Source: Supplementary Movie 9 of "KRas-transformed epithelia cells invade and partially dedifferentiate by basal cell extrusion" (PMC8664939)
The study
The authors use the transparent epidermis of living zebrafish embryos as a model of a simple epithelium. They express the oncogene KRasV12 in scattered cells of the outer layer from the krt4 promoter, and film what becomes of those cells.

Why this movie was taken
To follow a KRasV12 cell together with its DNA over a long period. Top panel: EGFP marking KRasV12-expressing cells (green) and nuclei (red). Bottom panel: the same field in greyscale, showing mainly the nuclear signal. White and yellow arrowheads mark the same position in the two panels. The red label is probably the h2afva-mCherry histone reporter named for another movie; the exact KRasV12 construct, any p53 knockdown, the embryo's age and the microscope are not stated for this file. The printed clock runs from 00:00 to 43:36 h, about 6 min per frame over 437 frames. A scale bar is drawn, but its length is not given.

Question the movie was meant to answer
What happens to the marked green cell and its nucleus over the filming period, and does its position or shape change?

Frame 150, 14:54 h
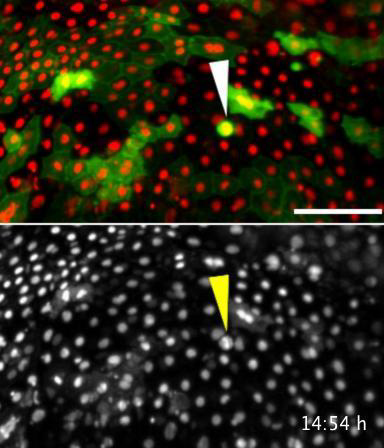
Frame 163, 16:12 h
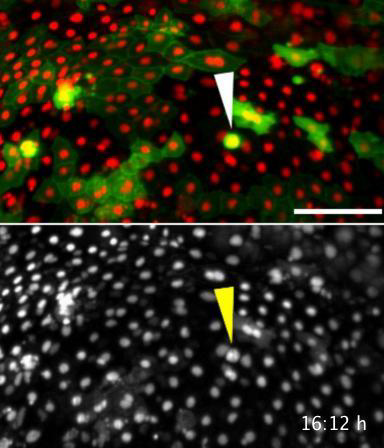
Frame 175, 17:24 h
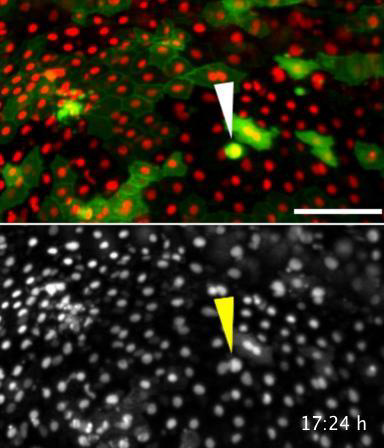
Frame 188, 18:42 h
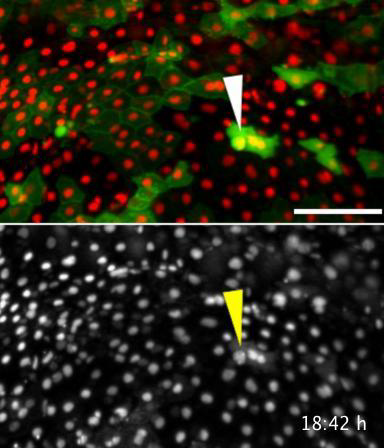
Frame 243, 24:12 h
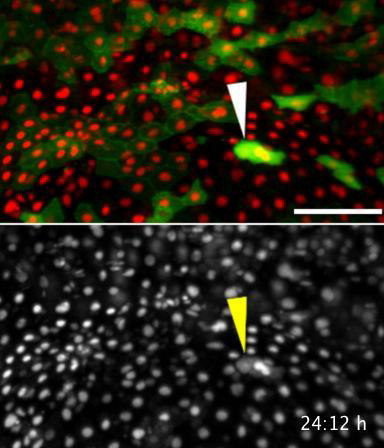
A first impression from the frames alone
A long-lived detached KRasV12 cell loses its distinct histone signal soon after contacting another KRasV12 cell, while its EGFP stays bright. Seen: the marked cell keeps one bright nuclear body through about 15 h of detachment. Histone signal then falls by about a third (earlier note) within roughly an hour of contact, while the EGFP disc stays visible for a further 2 h or more and then merges into one smooth lobe. No scattering fragments are seen, and the partner's nuclei stay bright. Known: dying cells usually condense or fragment their chromatin, and acid compartments dim EGFP more than mCherry, so selective loss of the histone signal is the reverse of ordinary phagosomal quenching. Inference: cell fusion, entosis-like uptake between transformed cells, nuclear expulsion, or a nucleus moved out of the projected depth.

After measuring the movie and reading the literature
Marked KRas cell loses its nuclear signal midway
In one cell of one movie cited as evidence that invading KRas cells stay alive, the nuclear label fades by about 70% around the time the cell meets another KRas cell, and the green ball seen on the far side afterwards shows no clear nucleus for its last 15 hours; why, and whether it is dead, is untested.

What cannot be tested comes first. The file holds projections without a membrane marker, DNA dye or death marker, and only one cell, one contact and one movie were measured. Cause, mechanism and viability are therefore inferred.

The first reader saw a rounded KRasV12 cell lose its histone signal soon after touching a second one. The loss is present in that 1 of 1 cell and is larger than stated. Its core in the nuclear panel reads 210 at frames 150-160, about 180 just before contact, 146 by frame 200 and about 120 by frame 250, while EGFP-negative neighbours go from 143 to 128. Part of what remains is EGFP leaking into red: blobs without a nuclear core mostly give a grey/green ratio of 0.32-0.39, whereas the ball falls from 0.88 to 0.51 by frame 250. About 70% of its own nuclear signal is then gone. Some remains: the late ball is still slightly brighter than bleed-through alone, and its further dimming is largely shared with neighbours.

The link to contact is weak. The steepest fall is at frames 184-192, as the green outlines join, but decline starts 15-25 frames earlier, and the neighbour-normalised signal had already wandered between 1.15 and 1.48. Partner nuclei also dim at frames 194-206, though they recover and the ball does not.

The merger is temporary. A round body separates on the far side at frame 288 and is seen alone for 15 h without a clear nucleus. This argues against a nucleus merely shaded by the partner. That it is the same body is inferred, because green is saturated over frames 262-287.

I favour a dying, dead or nucleus-losing body (50%). Depth effects, a swap of objects and entosis-like uptake remain open. EGFP persistence does not prove life: one small EGFP-only body in the field lasts over 14 h. Histone dispersal and loss is known in engulfed polar bodies and nuclear disappearance in entosis, so the kind of event is known.

The interest is that the source paper cites this movie as showing that internalised cells do not die, while its authors told reviewers that red-nuclei movies do not address death. I found no mention of the fading in the passages and figures read; Figs 1 and 4 were not opened. One cell does not overturn the paper's caspase, macrophage and division evidence. The original z-stack would settle the point.

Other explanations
1. Depth, focus or shading (about 20%). For: partner nuclei dip at 194-206. Against: partner recovers and the ball does not; the isolated later body has no clear core; neighbours fall only about 10% from frames 155 to 250. No z data.
2. Object swap: the late marked ball is another EGFP body, e.g. part of the partner's tail (about 15%). For: saturated gap 262-287, smaller later size (equivalent diameter 17.1-17.6 v 14.4-14.5 px, partly dimming), tail rounding at 287-288. Against: a bump appears to cross at 275-288 and the core ratio is 0.51 on both sides of the gap. It would not explain the loss already present by frame 225.
3. Entosis-like uptake with chromatin digestion and release (about 10%). For: steepest loss at 184-192; a partner lobe spreads round the ball at 186-190; later exit. Against: decline begins before merger; no membrane data.
4. Permanent fusion (about 1%): a body separates at frame 288.
5. Bleaching or scaling (under 5% for the loss at 160-225; likely for much of the later dimming).
6. Early red core came from an overlapping EGFP-negative nucleus (about 5%): companions flank the ball at 150-184 but are dimmer and separately visible.

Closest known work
Nearest opened: PMC11581207 (passages): mCherry-histone in engulfed C. elegans polar bodies disperses through the phagosome (about 10 min) and disappears (about 86 min). Same: histone reporter lost from a body. Differs: engulfment proven, faster, no exit.
PMC8664939 (opened, source): same movie, read as a living migrating cell; the nuclear fading is not mentioned in passages read.
PMC9618776 (passages): same group; nuclei of invaded KRasV12 cells deform, phospho-H2A.X in 12.23% of invaded v 1.3% of surface cells; no histone loss in passages read.
PMC10907354 (passages): entosis review; inner nuclei disappear late, 12-18% of inner cells are released and appear normal.
Abstract only: PMC6224566, PMC13522565.
Left as new: one KRasV12 cell, in a movie used as evidence of survival, whose nuclear signal mostly fades while a bright EGFP body persists.

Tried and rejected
Permanent fusion: a body separates at frame 288. Contact alone as a sudden trigger: decline begins about frames 160-170, within earlier swings. Bleaching alone for the loss at 160-225: neighbours change little. Repeated frames: none. Raw grey as nuclear signal: rejected, EGFP leaks in. EGFP constancy before frame 288: untestable (saturation). Movie 11 as replicate: too coarse. Drift-corrected migration: estimate too crude to use. A wider claim that EGFP overcounts surviving invaders: dropped, only one cell counted.

